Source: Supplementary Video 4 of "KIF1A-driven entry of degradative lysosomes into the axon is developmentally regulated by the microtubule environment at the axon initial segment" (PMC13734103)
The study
The authors ask how the kinesin-3 motor KIF1A moves lysosomal vesicles in cultured neurons, and whether the axon initial segment (AIS), a specialised region of the proximal axon, affects this transport.

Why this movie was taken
It compares the AIS of live rat hippocampal neurons, 7 days in culture, under three conditions stacked top to bottom: control scrambled shRNA (Scr); shRNA against ankyrin-G (AnkG), the main AIS scaffold protein; and shRNAs against EB1 and EB3, microtubule-binding proteins enriched at the AIS. All neurons also express mNeonGreen-tagged KIF1A (green). Magenta is SiR-Lysosome, a dye reporting active cathepsin D in lysosomes. Arrowheads were added by the authors: white for example SiR-Lys vesicles, green for example KIF1A puncta without SiR-Lys. Spinning-disk microscopy, 60× objective; the printed clock runs 0.00 to 29.85 s over 200 frames, about 0.15 s apart. No scale bar is visible, and the side facing the cell body is not labelled.

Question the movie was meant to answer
Does depleting AnkG or EB1+EB3 affect the movement of KIF1A and SiR-Lys vesicles, separately or together, through the AIS?

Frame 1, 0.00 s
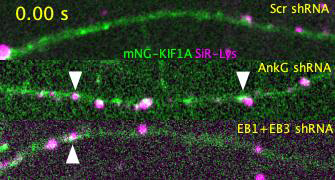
The proximal axon is a checkpoint on the route from the cell body to the rest of the axon. Its microtubules mostly point plus-end outward, so KIF1A, a plus-end-directed motor, should carry vesicles into the axon, while dynein brings cargo back. Ankyrin-G anchors the AIS membrane proteins and links them to the microtubules partly through EB1 and EB3, so removing either side tests whether this scaffold holds back KIF1A, its lysosomal cargo, or both.

At the start, the control axon carries mNG-KIF1A as a nearly continuous band with a few brighter spots, probably a mix of soluble motor and motor on vesicles too dense to resolve. Cathepsin D-active lysosomes sit toward the two ends of the segment, leaving a long middle stretch without obvious ones. In the AnkG-depleted axon, lysosomes are strung along much of the segment and several overlap or adjoin KIF1A puncta, including both marked ones. The EB1+EB3-depleted axon holds fewer, spaced lysosomes, one marked vesicle overlapping KIF1A.

This pattern would fit freer entry after ankyrin-G loss, but one axon per condition at one instant cannot show it. Overlap also does not prove that KIF1A is pulling, and the differing background noise makes KIF1A brightness unsafe to compare between neurons.

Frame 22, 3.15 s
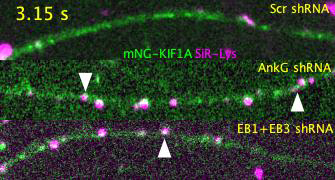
Two opposing streams of lysosomal vesicles now show along these microtubules. In the EB1+EB3-depleted axon the marked vesicle runs rightward almost without pause, keeping its KIF1A signal, and passes a brighter, larger lysosome moving the other way at about 1.5 s; a paler KIF1A-positive vesicle follows the marked one. The authors describe the marked vesicles as anterograde, so rightward is axonward, with KIF1A likely pulling; the opposing lysosome is probably on dynein.

The AnkG-depleted axon mixes runs and pauses. A faint vesicle with KIF1A leaves the bright lysosome beside it, which stays put, and travels rightward; so the overlap I noted there was mere proximity. The other marked vesicle stalls until about 2.7 s, then starts in the same direction, while several large lysosomes remain parked despite overlapping KIF1A, perhaps tethered or in a motor tug-of-war.

In the control, one lysosome moves leftward to join a nearly stationary one, and a small KIF1A-positive vesicle advances rightward, so the intact AIS is not closed to transport.

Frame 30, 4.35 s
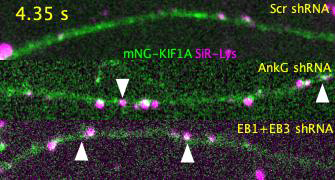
Lysosomes are passing one another on the same axon, so a parked organelle does not block the route, probably because separate microtubules or tracks offer a way round. In the AnkG-depleted axon the first marked vesicle overlaps a parked lysosome at about 3.6-3.75 s and leaves it behind without an obvious long pause. Its KIF1A is faint afterwards, perhaps because few motors are needed or because the signal is lost in noise. The second marked vesicle overtakes another pair. A bright lysosome with little KIF1A, which had been running rightward, stops at about 3.3-3.6 s and then runs back leftward past its starting point, so one organelle can reverse within a second, probably as dynein takes over.

In the EB1+EB3-depleted axon the marked vesicle keeps moving rightward, the paler one behind it gains ground, and a newly marked faint vesicle approaches the lysosome still creeping leftward.

In the control, one lysosome separates from its pair and runs leftward, while the KIF1A-positive vesicle continues rightward about as far as the marked EB1+EB3 vesicle (if magnification is equal). The intact AIS therefore permits both directions.

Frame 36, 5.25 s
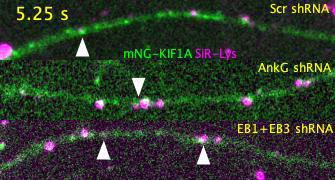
KIF1A-bearing vesicles keep advancing rightward in all three axons, and in the EB1+EB3-depleted one they do so past oncoming traffic. In the control, the vesicle followed earlier, now marked, keeps its KIF1A signal and moves steadily, while the released lysosome runs leftward toward it and its former partner stays put. The control vesicle covers at least as much axon as the marked AnkG and leading EB1+EB3 vesicles (if magnification is equal), so an intact AIS does not obviously slow this cargo once it is moving.

In the AnkG-depleted axon, one marked vesicle leaves the field and the other merges with the next parked lysosome, so passage is not yet shown there. A lysosome beyond it moves right, then slips back, consistent with opposing motors or a tether.

In the EB1+EB3-depleted axon, the newly marked faint vesicle passes the leftward lysosome. Farther along, the paler KIF1A-positive vesicle reaches the marked one, which is closing on a lysosome that had been coming leftward and now wavers almost in place, so cargoes in one axon engage their motors at different times.

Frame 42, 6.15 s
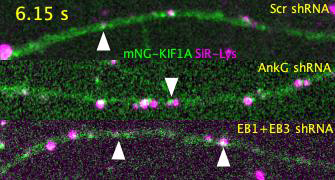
Short pauses now look as important as crossings in setting how far each cargo gets. The control vesicle carrying KIF1A hardly advances until about 5.55 s, then runs rightward quickly, while the leftward lysosome slows after 5.85 s. Both directions are therefore intermittent even with the AIS intact, perhaps through motor detachment or brief tethering.

In the AnkG-depleted axon, the marked vesicle apparently emerges beyond the parked lysosomes, so that cluster delays it without blocking it. Its identity is uncertain while they overlap. KIF1A signal now trails a lysosome there, which could be two vesicles or a lag between channels on one moving vesicle. The lysosome that slipped back settles beside the parked one.

In the EB1+EB3-depleted axon, the leading vesicle crosses the one ahead at about 5.7 s, and that neighbour then runs leftward again, ending behind its own starting point. The faint KIF1A-positive vesicle continues rightward more slowly, so KIF1A-associated movement plainly persists in this axon.

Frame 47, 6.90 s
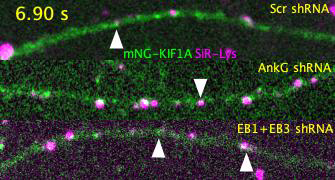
Lysosomes keep switching between running and waiting, each on its own schedule, probably as motors engage, detach or oppose one another. In the AnkG-depleted axon, the marked lysosome runs rightward while a fainter, KIF1A-positive vesicle drops behind and only creeps the same way. The trailing KIF1A I noted was therefore most likely on this second vesicle, not a channel lag. The lysosome that had slipped back stays beside the parked one; farther along, a different lysosome leaves its partner and sets off rightward after about 6.5 s.

In the EB1+EB3-depleted axon, the leading vesicle advances while a lysosome behind it runs leftward and speeds up, so both directions still operate. The faint marked cargo comes apart into two signals: a KIF1A spot without detectable SiR-Lys runs ahead, about one and a half times the leader's distance, while the faint lysosome falls behind it. They were probably two cargoes travelling together, so overlap over a short stretch does not prove a shared vesicle.

In the control, the marked vesicle moves rightward steadily but over less distance than those, and the leftward lysosome stalls. Since that vesicle ran fast moments ago, this gap could reflect ordinary fluctuation and not an AIS brake.

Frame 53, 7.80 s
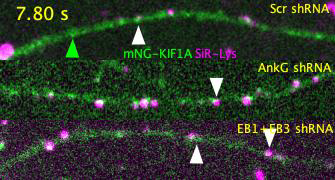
KIF1A now shows movement without a detectable lysosome: in the control, a newly marked punctum lacking SiR-Lys advances rightward at roughly the pace of the marked KIF1A-positive lysosome ahead. It is probably on other KIF1A cargo, such as a synaptic vesicle precursor, or on a lysosomal vesicle with too little active cathepsin D to detect. The marked control vesicle advances steadily and matches the leading EB1+EB3 vesicle (if magnification is equal), weakening any case for a brake from the last interval.

In the AnkG-depleted axon, the marked lysosome creeps, then speeds up after 7.5 s. The faint follower appears to gain on it, and a KIF1A-positive vesicle farther back sets off rightward, so slowing there is temporary.

In the EB1+EB3-depleted axon, the marked KIF1A spot catches a small KIF1A-positive lysosome that had waited since about 5.7 s and now resumes, and signal emerges beyond a nearly stationary lysosome. Something has crossed, but the two can no longer be told apart. A pale KIF1A-positive vesicle pulls ahead of the leader, probably the one that had been catching up.

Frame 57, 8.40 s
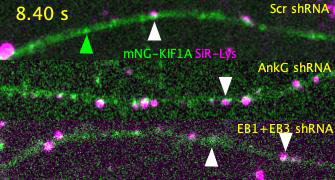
In the control, two lysosomes on opposite courses meet inside the intact AIS. The leftward lysosome, stalled until now, resumes mainly after 8.10 s, while the marked KIF1A-positive vesicle keeps advancing rightward; by 8.40 s they overlap, so whether they pass is not yet shown. The stall was therefore reversible, probably with dynein re-engaging. The punctum without SiR-Lys still matches the marked vesicle's pace, suggesting KIF1A can drive different cargoes at similar speed.

In the EB1+EB3-depleted axon, KIF1A signal, with faint SiR-Lys, is now clear of the nearly stationary lysosome, supporting a crossing. It and the leader cover about the control vesicle's distance (if magnification is equal). Behind them, a vesicle rich in KIF1A moves rightward a little faster. Its SiR-Lys is too weak to stand out in any one frame but follows the same path, so it is probably a lysosomal carrier with little active cathepsin D rather than unrelated cargo.

In the AnkG-depleted axon, the marked lysosome creeps and then jumps ahead after 8.25 s, covering only about half as much, with its follower close behind. One AIS scaffold loss thus does not make every vesicle faster.

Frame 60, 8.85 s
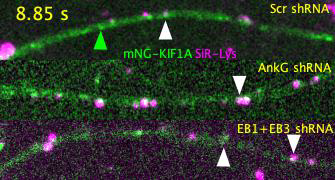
The two lysosomes that met inside the control AIS have now passed each other, so opposing traffic can cross with the scaffold intact. They separate by 8.55 s, the brighter one continuing leftward, probably on dynein, and the marked vesicle rightward with KIF1A. Its SiR-Lys is weak once alone, so much of the signal at the overlap came from its partner. The punctum without SiR-Lys moves slightly farther than the marked vesicle.

In the AnkG-depleted axon, the marked lysosome, slow a moment ago, runs steadily into contact with the parked lysosome ahead, and its follower keeps nearly the same pace. It now matches the control punctum (if magnification is equal), so its earlier lag was probably ordinary pausing rather than an effect of ankyrin-G loss. Whether it gets past is not yet shown.

In the EB1+EB3-depleted axon, both marked vesicles advance about as far as the control's, while the vesicle ahead draws farther away. A leftward lysosome slows as it nears a parked one, so approaching a neighbour may coincide with pausing.

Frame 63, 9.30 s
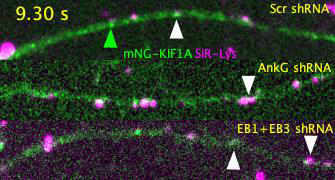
In the AnkG-depleted axon, a lysosome gets over another parked neighbour. The marked vesicle merges with the parked lysosome at about 9.00 s, with KIF1A signal briefly on the leading side, and a second body emerges ahead by 9.30 s, most simply the marked vesicle passing without a long stop. Identity is lost during the overlap. Its faint follower hardly advances, so the two no longer share a pace, and a small lysosome farther back shifts leftward, mainly at the end.

In the EB1+EB3-depleted axon, the leader speeds up to roughly one and a half times the distance of the control vesicle (if magnification is equal), and the vesicle ahead now keeps about the same pace. The faint marked vesicle, however, only equals the control's, so this is not a uniform release. The leftward lysosome slides alongside its parked neighbour, suggesting room for separate tracks.

In the control, the marked vesicle, the KIF1A punctum and the oppositely moving lysosome all advance steadily by similar amounts.

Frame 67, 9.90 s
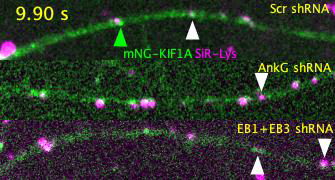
Opposing cargoes cross again in the intact AIS, this time involving KIF1A without detectable SiR-Lys. The control punctum and the leftward lysosome overlap at about 9.75 s, and by 9.90 s they have just changed order, though they still touch. The marked KIF1A-positive vesicle advances farther than the punctum, so their earlier matching pace has ended.

In the AnkG-depleted axon, the marked lysosome barely moves until 9.75 s, then jumps clear of its parked neighbour, strengthening the case for passage but showing a brief delay. Farther back, a small lysosome slides leftward, mostly before 9.60 s, and KIF1A signal moves leftward with it. KIF1A therefore probably rides on cargo that dynein is pulling, so its presence need not set direction. In other neurons KIF1A travels with a cargo both ways [PMC5132087].

In the EB1+EB3-depleted axon, the faint KIF1A-positive vesicle now covers about one and a half times the distance of the leader or the control vesicle (if magnification is equal). The ranking has reversed within one axon, favouring individual fluctuation over a uniform release.

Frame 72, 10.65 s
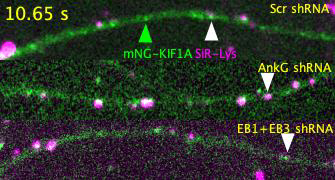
Speed shifts within each axon again, and this time KIF1A cargo without detectable SiR-Lys runs fastest in the control. Its punctum separates cleanly from the leftward lysosome, completing the crossing, and travels about a third farther than the marked KIF1A-positive vesicle, though it slows toward the end. The lysosome it passed lingers until about 10.35 s, then runs on leftward.

In the AnkG-depleted axon, the marked lysosome only creeps, mostly after 10.35 s. A KIF1A spot just behind it stays put, as it has since the start, on a short side process or crossing neurite, so it tells nothing about transport along this axon; another punctum without obvious SiR-Lys seems to run ahead. The small lysosome farther back now sits still and keeps its KIF1A signal, supporting the idea that the motor is on board but not driving it.

In the EB1+EB3-depleted axon, the leader exits and the faint marked vesicle runs steadily, about one and a half times the control vesicle's distance (if magnification is equal), but a KIF1A-rich vesicle behind covers much less. One lysosome slides off its parked neighbour and continues leftward, so their contact was temporary.

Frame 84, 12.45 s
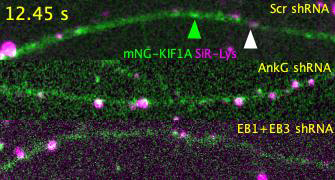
Crossings carry a variable time cost, even with the AIS intact. In the control, the marked KIF1A-positive vesicle runs quickly into a nearly parked lysosome by about 11.55 s, then advances less than half as far in the next 0.9 s. KIF1A signal emerges on the far side by 11.85 s, supporting passage, but the vesicle then reaches a faint lysosome already there, so its identity is less secure. The KIF1A punctum without SiR-Lys advances steadily and farther, perhaps because it meets no such neighbour. The leftward lysosome nearly halts between about 11.25 and 11.85 s, then resumes.

In the AnkG-depleted axon, the marked lysosome soon stalls, while KIF1A puncta without obvious SiR-Lys seem to advance toward the parked lysosome behind it. Motor traffic therefore probably continues while lysosomes wait.

In the EB1+EB3-depleted axon, the faint marked vesicle slows by 11.25 s and becomes hard to follow. Farther back, one lysosome runs leftward into another, and a slow rightward KIF1A punctum converges with a lysosome that turns leftward after 11.85 s. Neither depletion abolishes pausing.

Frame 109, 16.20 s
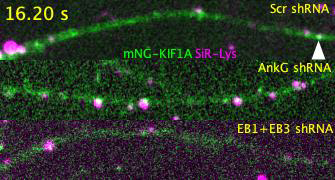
An intact AIS lets the same cargo stall and then resume. In the control, the marked KIF1A-positive vesicle leaves the faint parked lysosome behind, confirming that passage, then waits from about 13.65 to 15.00 s before running rightward again. Meanwhile the KIF1A punctum crosses the leftward lysosome and then the parked one, and catches up with the marked vesicle. KIF1A looks brighter there afterwards, perhaps because the two overlap rather than because motor was recruited. By 16.20 s another leftward lysosome has passed them.

In the AnkG-depleted axon, large lysosomes remain parked, and a small one shuttles back and forth beside its neighbour, consistent with opposing motors or a loose tether.

In the EB1+EB3-depleted axon, a faint vesicle travels rightward about as far as the control's marked one, also pausing. Farther back, the KIF1A-rich vesicle that had been moving rightward turns at about 13 s and goes leftward without losing its KIF1A, alongside and then just ahead of a brighter lysosome. Direction has changed while the motor stayed, probably because dynein took over and KIF1A was idle or outpulled. The lysosomes that had met behind them separate, both leftward but at different speeds.

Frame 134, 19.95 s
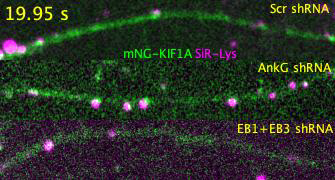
Lysosomes now run mostly toward the cell body, but KIF1A outlines both directions. In the control, three SiR-Lys vesicles move leftward through the intact AIS. The brightest keeps a strong KIF1A signal on its own path, and a second, which reaches a faint parked lysosome near the end, carries a weaker one, so dynein-driven lysosomes probably can carry KIF1A. Many KIF1A puncta meanwhile stream rightward. The marked vesicle has gone by 16.80 s, presumably out of the field.

In the EB1+EB3-depleted axon, the KIF1A-rich vesicle outruns the brighter lysosome and travels leftward about three times as far, with faint SiR-Lys on the same path. The lysosome it leaves carries little KIF1A, so these are two cargoes, and the one rich in this outward motor goes back faster. Near the right end, an outgoing faint vesicle crosses another that has just entered and runs leftward.

In the AnkG-depleted axon, the touching pair separates by 16.80 s and then barely moves. A lysosome splits from the large central one at about 18 s and shifts leftward. A KIF1A punctum runs rightward past parked lysosomes after about 17.4 s, while a small KIF1A-positive lysosome drifts leftward.

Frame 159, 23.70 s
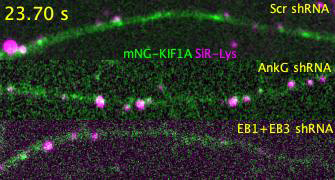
Return traffic through the control AIS continues, now met by new outward movement. The bright lysosome followed before runs leftward with KIF1A signal still on it, strengthening the idea that dynein-driven lysosomes can carry idle or opposed KIF1A. Two others move leftward behind it; the farther runs fast until about 21.9 s, waits until about 23.1 s, then shifts on. A KIF1A punctum without obvious SiR-Lys runs rightward until it slows near one of them, and a faint vesicle advances from the left.

In the AnkG-depleted axon, a lysosome leaves the middle cluster leftward and merges with the next parked one by 22.50 s, so that cluster is not permanently held. A faint KIF1A-positive vesicle runs rightward, then sits still from about 21.90 s, showing that KIF1A can be present on a stalled cargo. Another lysosome waits, then moves leftward mainly after 22.50 s.

In the EB1+EB3-depleted axon, the KIF1A-rich vesicle passes the parked lysosome leftward and halts beyond it at about 21.3 s, still bright with motor. A faint vesicle crosses that lysosome the other way and nears one creeping leftward, while another KIF1A-positive vesicle runs in from the far end. Bidirectional, intermittent transport thus persists in all three.

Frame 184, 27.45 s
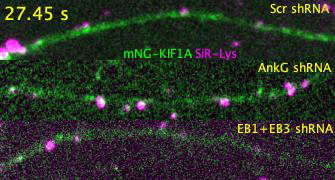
Outward lysosomal cargo meets return traffic in the control and EB1+EB3-depleted axons, and converges with it in the AnkG-depleted one. In the control, a faint vesicle overlaps the leftward, KIF1A-positive lysosome at about 24.30 s, emerges beyond it and runs rightward until it meets a second leftward lysosome at 27.45 s. So lysosomes can cross with the AIS intact. Another lysosome there waits until about 25.50 s, then runs leftward and stops at a faint parked one. KIF1A signal is left where it waited, so at least part of that overlap was a separate punctum.

In the AnkG-depleted axon, a lysosome leaves its large neighbour, runs rightward, pauses, then joins a cluster that others are entering from the right, so loss of ankyrin-G does not prevent crowding. Farther back, the stalled KIF1A-positive vesicle sets off leftward at about 25.8 s, its KIF1A still visible, so the motor's presence again does not dictate direction.

In the EB1+EB3-depleted axon, two vesicles meet near 24.7 s. The outward one carries clear KIF1A before and after and keeps running at roughly the control vesicle's pace (if magnification is equal), while the KIF1A-poor one continues leftward and stalls, so they most likely crossed.

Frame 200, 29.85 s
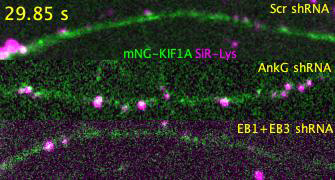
Crossings and re-sorting continue to the last frame. In the control, the faint outward vesicle clears the second leftward lysosome by 27.90 s and runs rightward until it nears other lysosomes. The KIF1A-associated lysosome keeps moving leftward with motor signal well above the axon around it, so KIF1A is probably on board.

In the AnkG-depleted axon, the crowded cluster spreads out from about 28.65 s, with bodies moving both ways, so it was not a lasting jam. A brighter lysosome enters from the left and apparently overtakes the slow KIF1A-positive vesicle. Another moves across the axon's axis, probably in a crossing neurite, so it should not count as AIS traffic.

In the EB1+EB3-depleted axon, the KIF1A-rich vesicle leaves the field leftward at about 28.9 s, still bright. A lysosome creeps leftward toward its parked neighbour, and the outward vesicle has stalled.

Across the movie, KIF1A and lysosomes move together and separately in all three axons. Neither depletion clearly abolishes or releases transport here; subtler effects on speed or flux need many neurons.

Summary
Microtubules carry lysosomes both ways along the proximal axon. KIF1A probably drives the rightward runs, which the authors call anterograde, and dynein the return. By 3.15 s, faint KIF1A-positive lysosomal vesicles run rightward in all three axons. Between 6.15 and 9.30 s, marked cargoes advance in every axon; the control also has a KIF1A punctum without detectable SiR-Lys, marked from about 7.65 s. Cargoes pause and resume individually: the control vesicle waits from about 13.65 to 15.00 s, then runs on and is near the far end of the field at 16.20 s. Opposing cargoes pass in the control at about 8.55 and 9.90 s, and vesicles get beyond parked lysosomes in the depleted axons (identity is sometimes lost during overlap). In the EB1+EB3-depleted axon a KIF1A-rich vesicle turns round at about 13 s, runs leftward and, after a halt, leaves at about 28.9 s with its KIF1A still on. Lysosomes move mostly leftward around 16-20 s, while KIF1A puncta still run rightward, before new outward vesicles meet the return traffic by 27.45 s. Some large lysosomes in the AnkG- and EB1+EB3-depleted axons stay almost in place to 29.85 s, while a crowded group in the AnkG-depleted axon forms and spreads again.

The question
This movie answers partly. KIF1A and lysosomes move together, and KIF1A also moves without detectable SiR-Lys, in the control and depleted axons, so neither depletion abolishes transport. A consistent release is not evident either. From 6.15 to 9.30 s, the marked AnkG vesicle and the EB1+EB3 leader advance only slightly farther than the control vesicle (if magnification is equal). The faint EB1+EB3 cargo goes about one and a half times as far, but what is marked starts as a KIF1A spot that has left its lysosome behind, so it is not one securely followed vesicle, and rankings reverse within axons. The control at 16.20 s shows passage with the AIS intact. One neuron per condition, no shown knockdown level and unequal noise leave modest effects on speed, flux or co-transport unresolved.

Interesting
First, bright, large lysosomes often park in the depleted axons while fainter KIF1A-positive vesicles travel, and the vesicle with most KIF1A for its SiR-Lys is among the faintest. KIF1A may favour small or less degradative carriers. I am moderately sure of the pattern, less of the cause, since faint cargo could simply be small, and a bright control lysosome with KIF1A does move. Tracking speed against SiR-Lys intensity, with LAMP1 and acidity markers, would test it.

Second, KIF1A rides on returning cargo. A leftward control lysosome keeps KIF1A on its path from about 13 to 29.85 s, and the EB1+EB3 vesicle reverses without losing it. Dynein may return idle or opposed KIF1A. Confidence is fairly high for the co-movement: the signal follows the vesicles well above the axon around them, some lysosomes in the same fields have far less, and in the authors' free-mNG control moving lysosomes carry almost none. KIF1A also moves both ways with BACE1 in sympathetic neurons [PMC5132087]. Whether it is idle is a guess. Acute dynein inhibition with sparse KIF1A labelling would help.

Third, cargoes pass parked or oncoming lysosomes, sometimes after a delay. Separate microtubules may provide bypasses; elsewhere, synaptic vesicle precursors pause at microtubule ends until they find a neighbour [PMC7873188]. Passage in the control is fairly secure; the mechanism is a guess. Super-resolution microtubule imaging combined with vesicle tracking could show whether vesicles switch tracks and whether pauses cluster at parked lysosomes or at microtubule ends.

